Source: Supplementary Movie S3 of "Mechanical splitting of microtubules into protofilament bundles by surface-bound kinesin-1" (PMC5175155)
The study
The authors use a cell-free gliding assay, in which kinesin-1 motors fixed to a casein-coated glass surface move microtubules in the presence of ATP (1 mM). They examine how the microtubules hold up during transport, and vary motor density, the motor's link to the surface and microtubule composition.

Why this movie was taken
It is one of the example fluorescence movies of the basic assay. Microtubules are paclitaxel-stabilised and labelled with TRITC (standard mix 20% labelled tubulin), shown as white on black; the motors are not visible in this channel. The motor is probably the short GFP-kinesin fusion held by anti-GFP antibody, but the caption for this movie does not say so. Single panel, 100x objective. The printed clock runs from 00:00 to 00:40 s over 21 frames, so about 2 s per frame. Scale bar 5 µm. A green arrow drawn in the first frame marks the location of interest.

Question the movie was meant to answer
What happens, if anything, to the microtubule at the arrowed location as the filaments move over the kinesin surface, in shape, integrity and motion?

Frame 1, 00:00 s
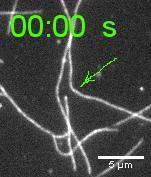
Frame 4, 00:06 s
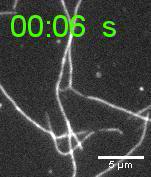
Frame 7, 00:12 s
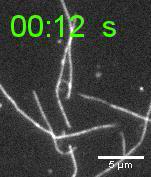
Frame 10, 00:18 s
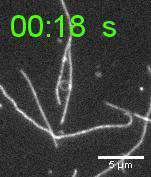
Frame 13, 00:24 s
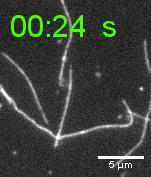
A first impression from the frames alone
Intact lattice feeds into a kink fixed on the surface and leaves as two diverging bundles of unequal brightness. Seen: the smooth bend sharpens by about 2 s. A faint strand then leaves its convex side while the arm beyond dims. The kink stays put, but the boundary between full and thinned lattice moves away with the gliding filament at about 0.45-0.5 µm/s. The earlier notes put the arm at about 60% and the strand at about a third of intact brightness, so together they nearly account for the whole filament. Inference: the lattice is split lengthwise as it passes a stationary splitting point, with tearing powered by transport. A bend held by surface motors would act like a wedge, so damage would grow in proportion to distance travelled. The initiating defect and the motors are invisible.

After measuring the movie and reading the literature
Gliding microtubule unzips sideways at a fixed bend
In one event, a microtubule driven round a bend by motors on the glass splits lengthwise at a spot that stays put on the surface, about 60% carrying on and about 40% peeling off into a small ring, which is the kind of motor-driven splitting the authors themselves report.

Two limits come first. This is one event in one movie, and the direct test of lattice passing through the kink failed: speckles could not be followed consistently from trunk to arm. Flow through the kink is inferred.

The first reader's observation still holds. At 0 s the arrowed microtubule rounds a bend as one evenly bright filament. A stub appears by 2 s, a faint strand on the outer side by 4 s, and a loop by 10 s. The kink stays within about 0.1 µm in 6 of 6 frames. On the arm, the edge between full and thinned lattice travels at 0.466 ± 0.006 µm/s over seven frames, close to the speed of the arm's rear end after severing, 0.48 µm/s. The edge is a mark riding on the lattice.

The thinned arm has 0.55-0.66 of intact brightness without broadening. Arm plus strand comes to about 0.91-1.05 in four frames. The null spread is about 740 units, a control box drifted by about 2,400, and the final ring holds only about 71-79% of the missing signal. The sum is compatible with the whole filament, not proof of it.

The interpretation is partly supported. Lengthwise splitting at a stationary point is well supported. The bend as wedge is not: at a second tight bend in the same movie, lattice keeps 0.87-1.00 of its brightness in 7 of 7 frames, although a small fragment is left there as the tip turns. Bending is not sufficient; it may contribute.

A detail the reader missed is a notch about 0.5 µm long behind the boundary, darker than the rest of the thinned part in 5 of 5 frames. It could mark a fresh partial break or an older defect; the movie cannot separate them. Motors are unseen.

The source paper already reports the core: lengthwise splitting into bundles of about half brightness, rare splitting from the middle, rings, and a fixed split point, marked in six sequences in Fig. S2. The caption of this movie says a fragment is pulled off the side. Its model starts from frayed leading ends. Other work opened shows splitting at the tip, dimming before breakage and curvature-linked damage.

No second mid-filament event was found in three other movies, but S1 was sampled coarsely by eye. What is left as new is small: a measured trace of one rare case and its carried notch.

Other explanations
Bend alone acts as a wedge: about 10% as sufficient cause. For: the split sits at the kink. Against: at a second tight bend in this movie the lattice passes with post/pre brightness 0.87-1.00 in 7 of 7 frames, against 0.55-0.66 at the arrowed kink, and many sharp bends in S1 show no obvious thinning by eye. That second bend is not a clean control: a small fragment is left there as the tip turns, about 20-24 s. A bend may still contribute.
Pre-existing defect (gap, seam or end joint) reaching the kink as trigger: about 35%; not separable from a fresh break here.
Separate filament present before 2 s: under 3%; strand region empty at 0 s and the arm loses similar signal.
Two bundled filaments parting: about 4%; trunk and arm have single-filament brightness.
Defocus, bleaching or display artefact: under 2%; width not broadened, intact arm steady at about 460-510.

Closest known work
Nearest: PMC5175155 (source, opened): same phenomenon, fixed split point, same movie; its model covers frayed leading ends only.
PMC5522458 (passages opened): fast AFM of gliding microtubules splitting single protofilaments at the leading end; differs in being at the tip.
PMC7611741 (passages opened): local dimming before breaks in gliding microtubules, attributed to dimer loss; cites the source paper; no peeled bundle in the passages read.
PMC13159159 (passages opened): kinesin-driven buckling damages lattice, tubulin incorporation rising with curvature; no lengthwise peeling in the passages read.
PMC13345139 (title and opening only).
Left as new: only a measured trace of one mid-filament event, with a notch carried on the lattice.

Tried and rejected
Trunk-to-arm speckle test: inconsistent. First speed fit including frame 10: 0.415 µm/s, biased by a crossing filament. Tracking the new trunk tip: failed. Bend as sufficient cause: counted against by a second bend, 7 of 7 frames not thinned comparably. My earlier statement that the second bend showed no splitting is corrected: a fragment is left there as the tip turns. Matching S2-S4 crops to every third S1 frame: best 0.61 overall, 0.55 for S3, against a control of 0.92, so no sign that they are pieces of S1 at those times. Fluorescence balance as a precise test: not possible at this noise.

